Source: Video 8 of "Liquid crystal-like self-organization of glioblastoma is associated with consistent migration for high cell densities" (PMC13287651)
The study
The authors film established (LN229, U138) and patient-derived (GBM4, GBM10) human glioblastoma lines in culture and ask how cell divisions, density gradients and overall cell density relate to cell movement and to the arrangement of cells in the layer.

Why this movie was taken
It is one of a set showing a confluent monolayer of each line. File order points to GBM10, a primary line from a human biopsy; the LN229 movie (Video 9) cannot be fully excluded. No drug treatment is stated. Cells were seeded at 450,000 per well in untreated 12-well plates and imaged from 24 h later at 37 °C and 5% CO2. The image is label-free phase contrast, one panel, with no fluorescent marker. In the experiment, images were taken every 3 min for 60 h, with a field of about 0.29 mm². The movie has no clock or scale bar; the time it covers and its frame interval are not stated, and about half its frames are repeats.

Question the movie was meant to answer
How do cells in a confluent layer move, and how are they arranged relative to one another, over time?

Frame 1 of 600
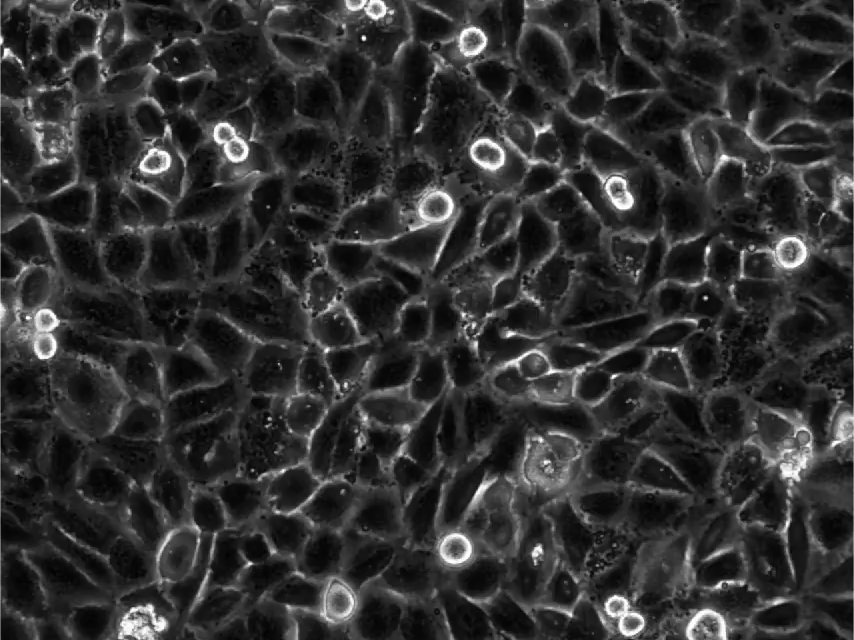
This is a crowded sheet of human glioblastoma cells, probably the patient-derived line GBM10, growing on plastic. Glioblastoma cells normally crawl by pushing out actin-rich protrusions, gripping the substrate through integrins and contracting with myosin. In a confluent layer, neighbours occupy most of the space, so a cell can move mainly by squeezing past others, swapping neighbours or being carried along with them. The movie asks how much movement remains under this crowding, and whether cells align with their neighbours.

At the start the layer is essentially closed. Most cells are flat and polygonal or spindle-shaped, with phase-bright borders where they abut. Small groups of elongated cells lie parallel, but no single direction dominates the sheet, so any alignment is local.

The population is still proliferating despite the contact. Several cells have rounded up into smooth, refractile spheres, as expected when mitotic cells loosen their adhesions and stiffen their cortex, and several touching pairs look like daughters finishing division. Each division should briefly free space, then add a cell to the crowd. A few irregular, granular clusters are probably dying cells or debris, so some loss may accompany growth. A single frame cannot show whether the sheet is flowing or jammed.

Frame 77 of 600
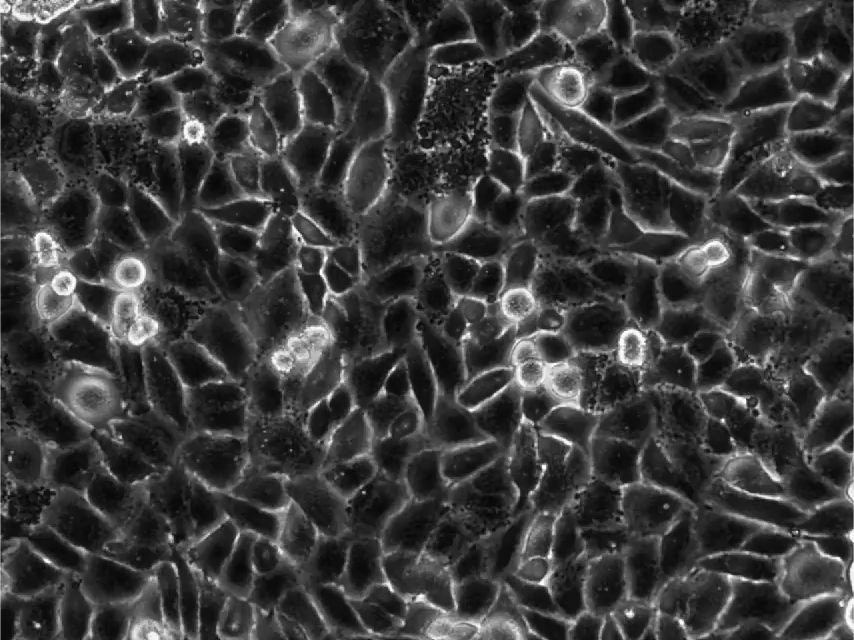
The sheet stays closed and its cells move only a little, so most of the change comes from reshaping and division rather than travel. Typical displacement over the interval is about half a cell width, no sheet-wide drift adds to it, and cells that can be followed keep most of their neighbours, although some do squeeze past one another. Lost outlines therefore reflect changing shape as much as migration. A small, spiky sphere, probably a dying cell, persists through much of the interval and shifts only modestly, perhaps carried by the cells beneath it.

Division continues. Rounded cells appear and disappear at new sites, and some show a bar across the middle, consistent with chromosomes lined up at metaphase. The number of cell outlines rises by about 5% and they shrink slightly, which fits slowly rising density. Clumped, irregular spheres suggest some death as well.

Dark granular patches come and go. The one in the upper middle alternates at least twice with a smooth, flat cell of much the same outline between the same neighbours, so it is probably one cell that thins and fills with dark globules, perhaps blebs or vesicles. Alignment remains local.

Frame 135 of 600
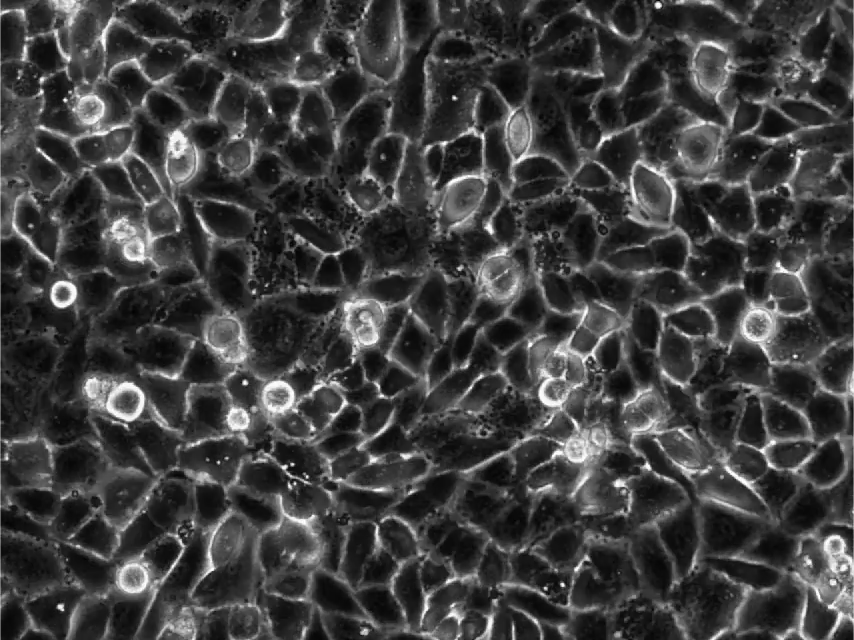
The layer keeps rearranging and dividing, and one unusually large cell, probably polyploid, shows how division works in a crowd. It flattens into a broad polygon, its margin briefly fills with dark globules, and it then rounds into an outsized sphere with a central bar consistent with a metaphase plate. It stays round for about 20 frames, longer than ordinary mitoses here, suggesting that the spindle checkpoint is delaying anaphase. Within one frame it then erupts into blebs and large lobes, as if cleavage had begun, but the large lobes merge into one smaller sphere beside a blebbing clump. Furrowing probably failed, although death is possible.

Not every sphere or pair is mitotic, as I first implied: several small spheres persist throughout while the cells around them change, and one pair never spreads and then turns ragged. These are probably dying or detached cells resting on the sheet.

The upper-middle granular patch turns into a smooth, domed cell and becomes granular again, with its outline and neighbours preserved. This supports a single resident cell changing state, and argues against bare substrate. Alignment remains local.

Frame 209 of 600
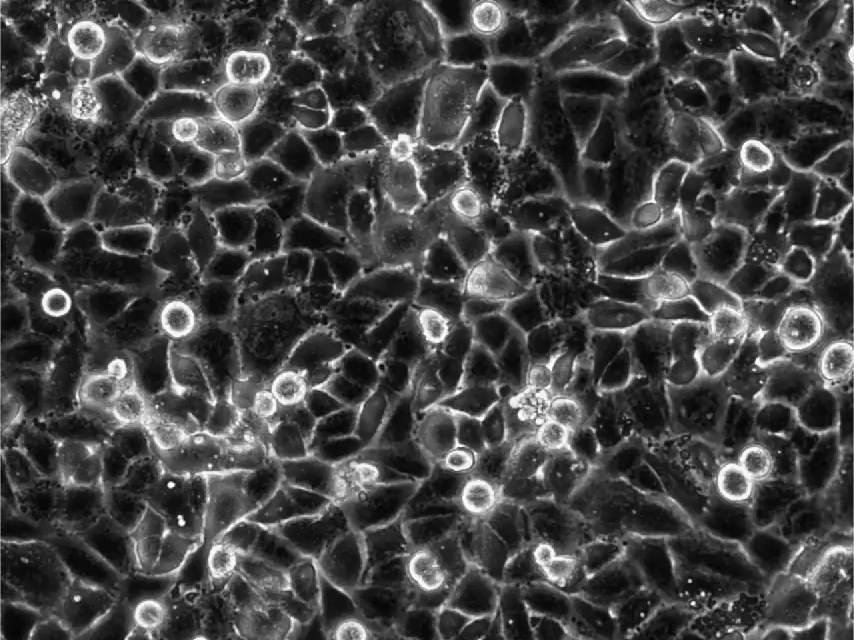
The sheet is still proliferating while moving little, and it now carries more rounded cells than at the start of the interval. One division runs its normal course low in the sheet: a smooth sphere becomes a two-lobed pair, then both daughters flatten into the layer. Against that quick sequence, the sphere beside the blebbing clump stays round, blebs, briefly draws out into a teardrop and never gives a clear pair. It finally gives way to dull, flatter lobes, which fits failed division or degeneration, though partial respreading is possible.

Nearby, a blebbing, granular cell compacts into a ball, then loses its refractile rim within a single frame. A hazy, granular body stays at the site, so the cell either ruptured or collapsed back into the layer. Two other spheres stay together throughout, so the rise in round cells is not all mitosis.

In the upper middle, the granular patch turns smooth twice. The second time it becomes a domed cell within about three frames, without any neighbour advancing over it. One cell therefore probably alternates between a thin, globule-filled state and a contracted dome. Alignment remains local.

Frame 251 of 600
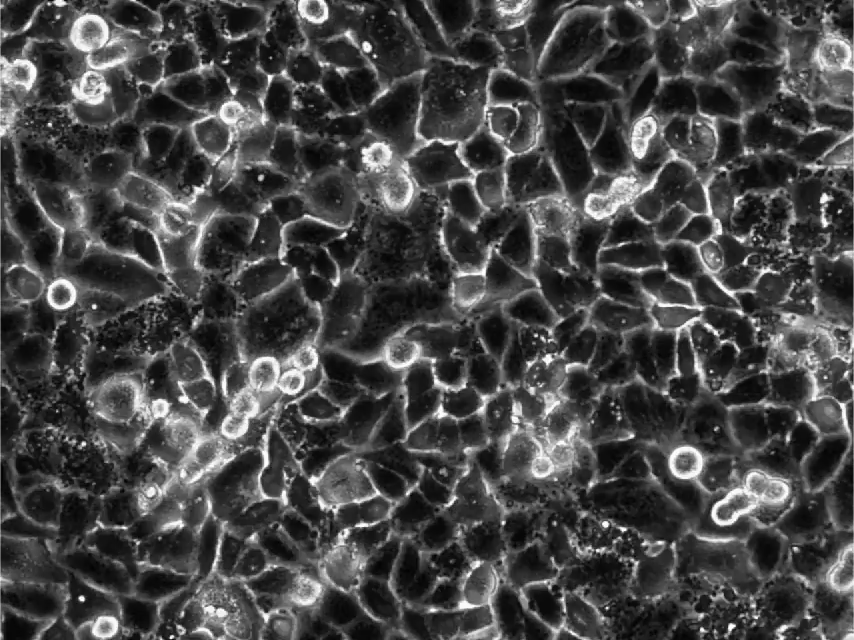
The layer keeps dividing, and several new daughters fail to separate. At lower right, two touching spheres, one with a metaphase-like bar, erupt into blebs within a frame or two of each other, and each emerges as a two-lobed pair. Blebbing is thus the prelude to cleavage here rather than a sign of death, yet neither pair spreads. Left of centre, two neighbouring rounded cells each cleave, press together, and end as one broad, notched body that flattens into a large granular area. Furrows have probably regressed, although crowded bodies overlap too closely to say how many cells result. Close by, a sphere splits into two smaller spheres, consistent with normal cleavage.

Losses are also likely. Toward the upper right, a cell is drawn into a thin strand that separates into two rounded bodies, one heavily blebbed, and neither respreads; this is probably fragmentation during death.

In the upper middle, the broad, smooth cell fills with dark globules across its whole area in a single frame, without withdrawing an edge, and later turns smooth again. Such a uniform switch points to a change of state in one resident cell, perhaps blebbing, not departure from the site.

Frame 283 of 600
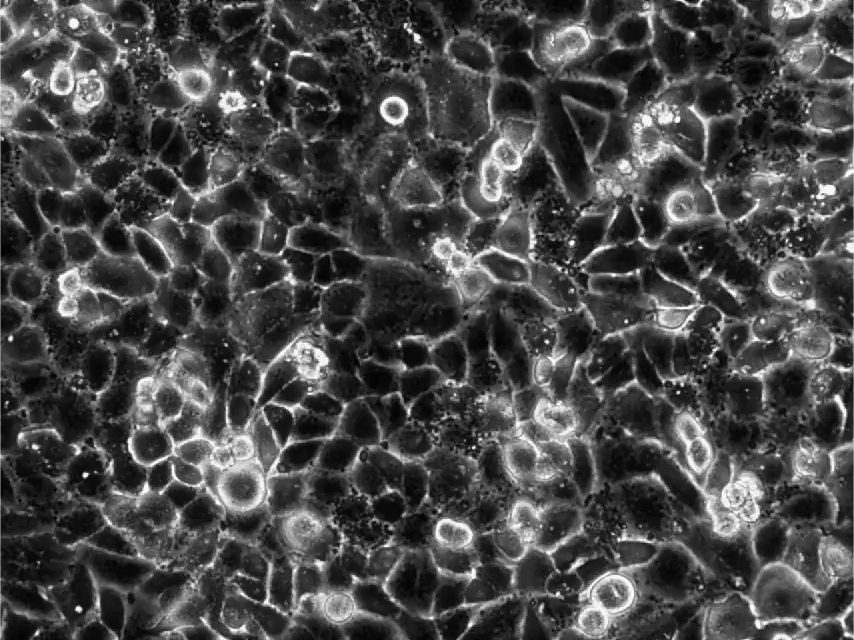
Rounded cells that had sat on the sheet now break down while new divisions begin. Of three touching spheres left of centre, intact at first, one blebs into fragments, and by the end only a ragged clump remains beside a thin process. At lower right, the two unspread daughter pairs press together and become a blebbed clump, so cleavage there probably ended in failed separation or death. Apoptosis is likely for the trio, perhaps after stalled mitosis, but no marker shows this.

Below the trio, a flat, outsized cell domes gradually, then becomes a large refractile sphere. It is probably entering mitosis, although rounding before death looks similar.

Low in the middle, two neighbouring spheres roughen and then appear as two-lobed pairs, consistent with cytokinesis. Brief blebbing again precedes cleavage, as expected when cortical tension peaks at the poles; neither pair has clearly respread.

The upper-middle cell fills with dark globules, then within about two frames becomes smooth and domes, and finally flattens again, all inside one outline. Alignment remains local.

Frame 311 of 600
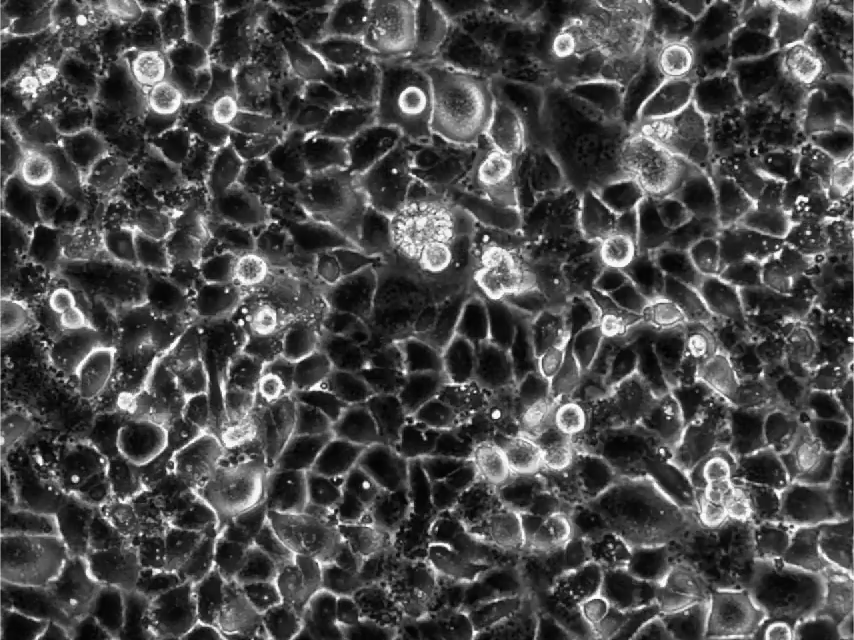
The sheet keeps dividing and turning over, while its outsized cells contract and respread without clearly dividing. The domed cell left of centre, which I thought was entering mitosis, instead flattens and later domes again, with no cleavage furrow. That weakens the mitosis reading and suggests cycles of cortical contraction and adhesion, although mitotic slippage is possible.

Near the centre, two touching spheres arise together. The lower becomes lobed while the upper shows a central bar, then the upper blebs and pinches, consistent with staggered divisions, perhaps of sister cells. They end as a ragged clump, so normal daughters are not assured. Next to it, a broad flat cell contracts into a smooth, oval, refractile body and then, within one frame, is covered in blebs. Its cortex has probably lost its hold on the membrane under high tension, fitting death or violent contraction.

The two pairs low in the middle lose their refractile outlines and flatten as adjoining cells, which supports cytokinesis. The upper-middle cell turns granular across its whole outline and then contracts into a dome, repeating its cycle in place.

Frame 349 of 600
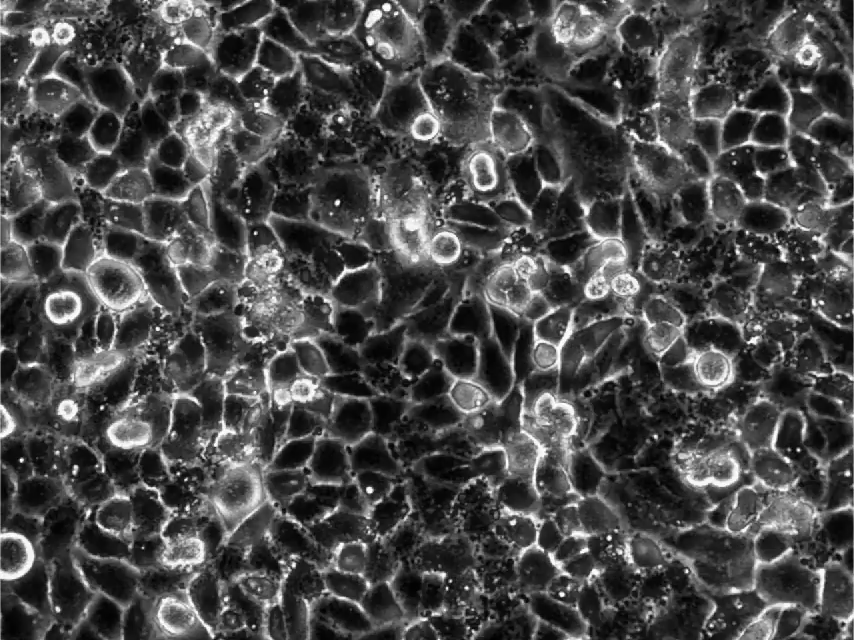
The sheet is still dividing, but rounded cells now follow different fates. At left, a smooth sphere with a central bar gives way, about 15 frames after rounding, to two small spheres that then lose their refractile outlines, as expected when daughters separate and respread.

Nearby, a strongly pinched pair instead becomes capsule-shaped and finally a nearly round body with a shallow notch. Its furrow has probably regressed, which would make a binucleate cell, although a pair turning on end could look similar. A sphere below it also becomes two-lobed and then a single oval. In the upper middle, another two-lobed body neither separates nor spreads, suggesting stalled division or a dead pair.

Blebbing recurs: left of centre, a smooth sphere and the granular cell pressed against it both burst into blebs within one frame, then recompact into two rounded bodies that end as a ragged remnant. Cleavage of the sphere or death of both would fit. The central blebbing cell compacts, rounds and then abruptly becomes flat and hazy, so respreading is as plausible as death.

The upper-middle cell passes from smooth to granular and back to a dome, still in the same place, so this contraction cycle keeps recurring.

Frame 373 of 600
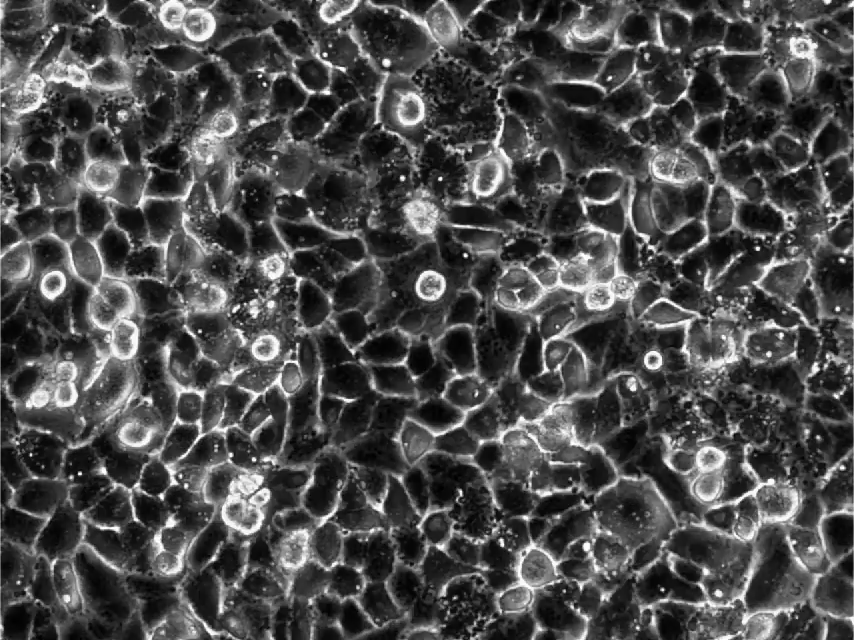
The outsized cells are now entering division, but splitting irregularly, which corrects my suggestion that they mostly contract and respread. At left, a domed giant rounds into a smooth sphere and shows a central bar consistent with metaphase. It then erupts into several lobes and gives way to two unequal bodies, each of which later looks furrowed. Below it, another giant flattens, rounds up fully, lengthens, becomes angular and ends as a tight cluster of lobes. Extra centrosomes in polyploid cells can build multipolar spindles that drive several furrows, so multipolar cleavage is plausible; violent blebbing before death could look similar, and spindles are not visible here.

At right, a smaller sphere also becomes lobed, but then loses its bright outline and apparently respreads, as daughters do. A neighbouring pinched body separates into two spheres, only one clearly losing brightness.

The upper-middle cell goes from smooth to granular and is still granular at the end, between the same neighbours as before. Elsewhere cells shift only locally, with no common direction.

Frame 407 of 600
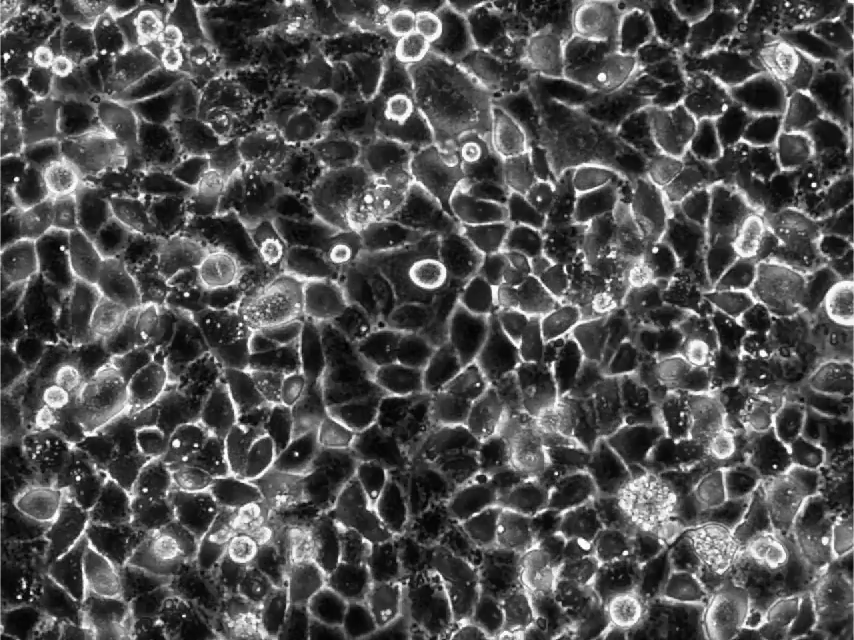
The outsized cells now give much stronger evidence of multipolar division. At the top, a domed giant rounds into a large sphere, abruptly becomes a lobed cluster and ends as three touching spheres, as expected if a spindle with extra poles drives several furrows; the chromosomes are not visible, and respreading has not yet been seen. At left, the two unequal bodies from the earlier giant become three lobes, then lose their bright outlines and flatten among their neighbours, so at least some products survive for now. The lower-left cluster instead stays rounded and lobed, suggesting failed separation or death.

Other giants differ: at lower right, one domes slowly, rounds and erupts into dense blebs, which could precede cleavage or be death. At the right edge, another stays round through several views, probably arrested.

Left of centre, a new sphere shows a bar consistent with metaphase. Beside it, a granule-rich cell domes, flattens until only scattered granules mark it, and domes again at the same site. The upper-middle cell also passes through its granular state and back towards a smooth surface, so several large cells contract and flatten repeatedly without leaving their places.

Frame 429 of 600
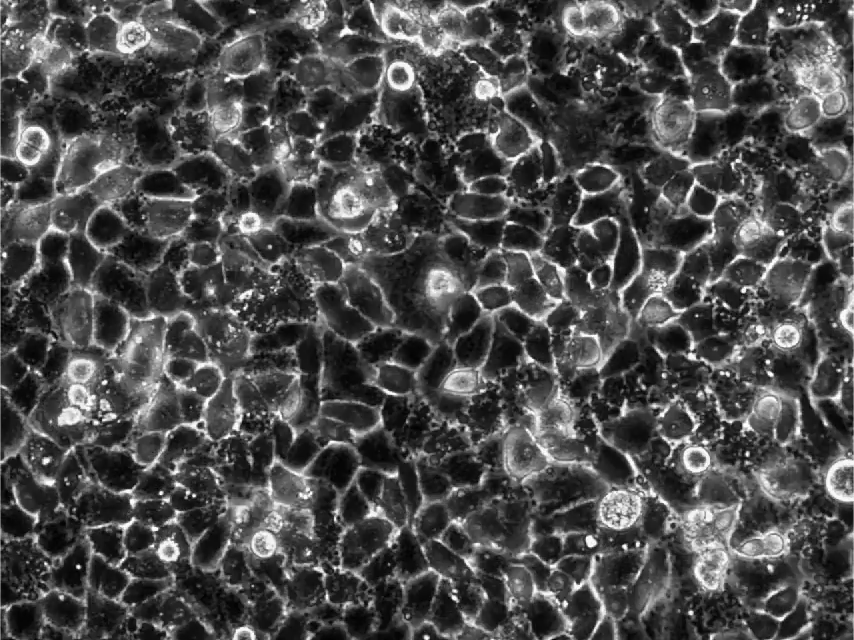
The clearest case yet of failed cytokinesis now plays out in an outsized cell. Left of centre, a domed giant rounds into a smooth sphere, pinches into two unequal lobes, then becomes a single capsule that flattens into one long cell. Its actomyosin furrow probably started to close but could not hold, which would leave a multinucleate cell. Farther up at the left, another rounded cell also becomes two-lobed but stays within one compact outline, so its outcome is open.

Ordinary division continues beside this: the sphere with the metaphase-like bar blebs and gives two small lobes that soon flatten, and a low sphere at right pinches into a pair that respreads. At the top, the three spheres do not separate: they draw back together inside one outline, lose their clefts one by one, and begin to lengthen as a single body. The several furrows have probably regressed there too, while a neighbouring cell divides normally.

At lower right, the densely blebbing giant instead shrinks to a granular ball with no furrow, making death more likely. The granule-rich cell left of centre flattens again after its dome, without visibly leaving the site.

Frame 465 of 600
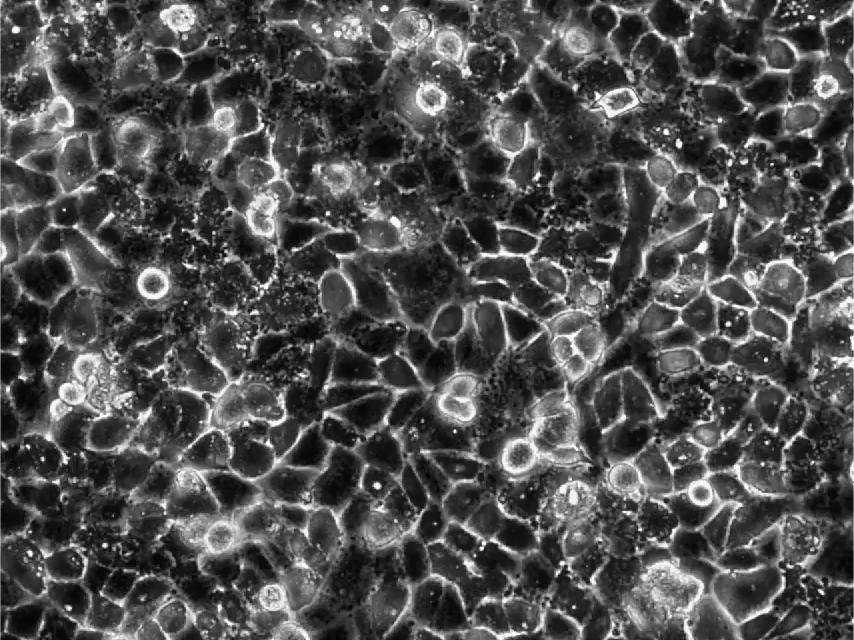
The sheet keeps dividing, and its outsized cells often start to divide but fail to separate. At lower right, a giant domes into a smooth sphere, then within one frame breaks into lobes. These press against the ragged, blebbed cell beside it and can no longer be told apart from it, leaving one granular mass that begins to flatten. The furrows probably failed, though the giant may have fragmented and died. The two-lobed cell at the upper left also loses its cleft and dims, which favours failed cytokinesis there. Left of centre, another giant only domes and flattens, so contraction without division persists too.

The granular giant at lower right holds its shape, then quickly loses its refractile edge. Its membrane has probably ruptured, supporting death over mitosis, although respreading is possible.

Ordinary-sized cells still round up, and near the centre one becomes a two-lobed pair that has not yet spread. Right of centre, a dark granular area smooths into polygonal cell outlines within a few frames and then turns granular again, the same switch of state seen in the upper middle. Long, narrow cells thread between neighbours; alignment remains local.

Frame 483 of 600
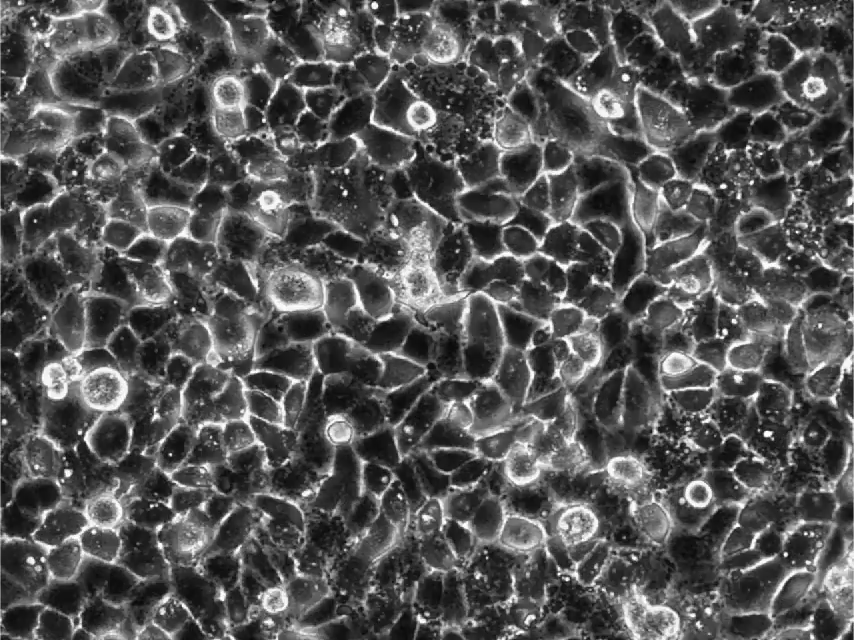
The sheet keeps producing ordinary daughters while its outsized cells keep contracting, with varied outcomes. Left of centre, a smooth sphere shows a bar consistent with metaphase, pinches into a pair about 12 frames after rounding and soon loses its bright outline, so its daughters have probably respread. The two-lobed pair near the centre also dims into the layer, favouring completed division there.

At far left, a granular giant beside the small persistent spheres draws in its margins and becomes a round sphere, probably entering mitosis. Another, left of centre, rises from its flat, granular state into a dome, as it has done before at the same site. To its right, a cell contracts into a spiky, granular body with trailing arms, as when myosin pulls against remaining adhesions; dying is also possible.

The lobed mass at lower right did not go on flattening, as I suggested: it contracts again and ends smaller and tailed, so degeneration or renewed contraction is more likely than recovery. The upper-middle cell passes from smooth back towards its granular state, so these cycles continue independently in different cells.

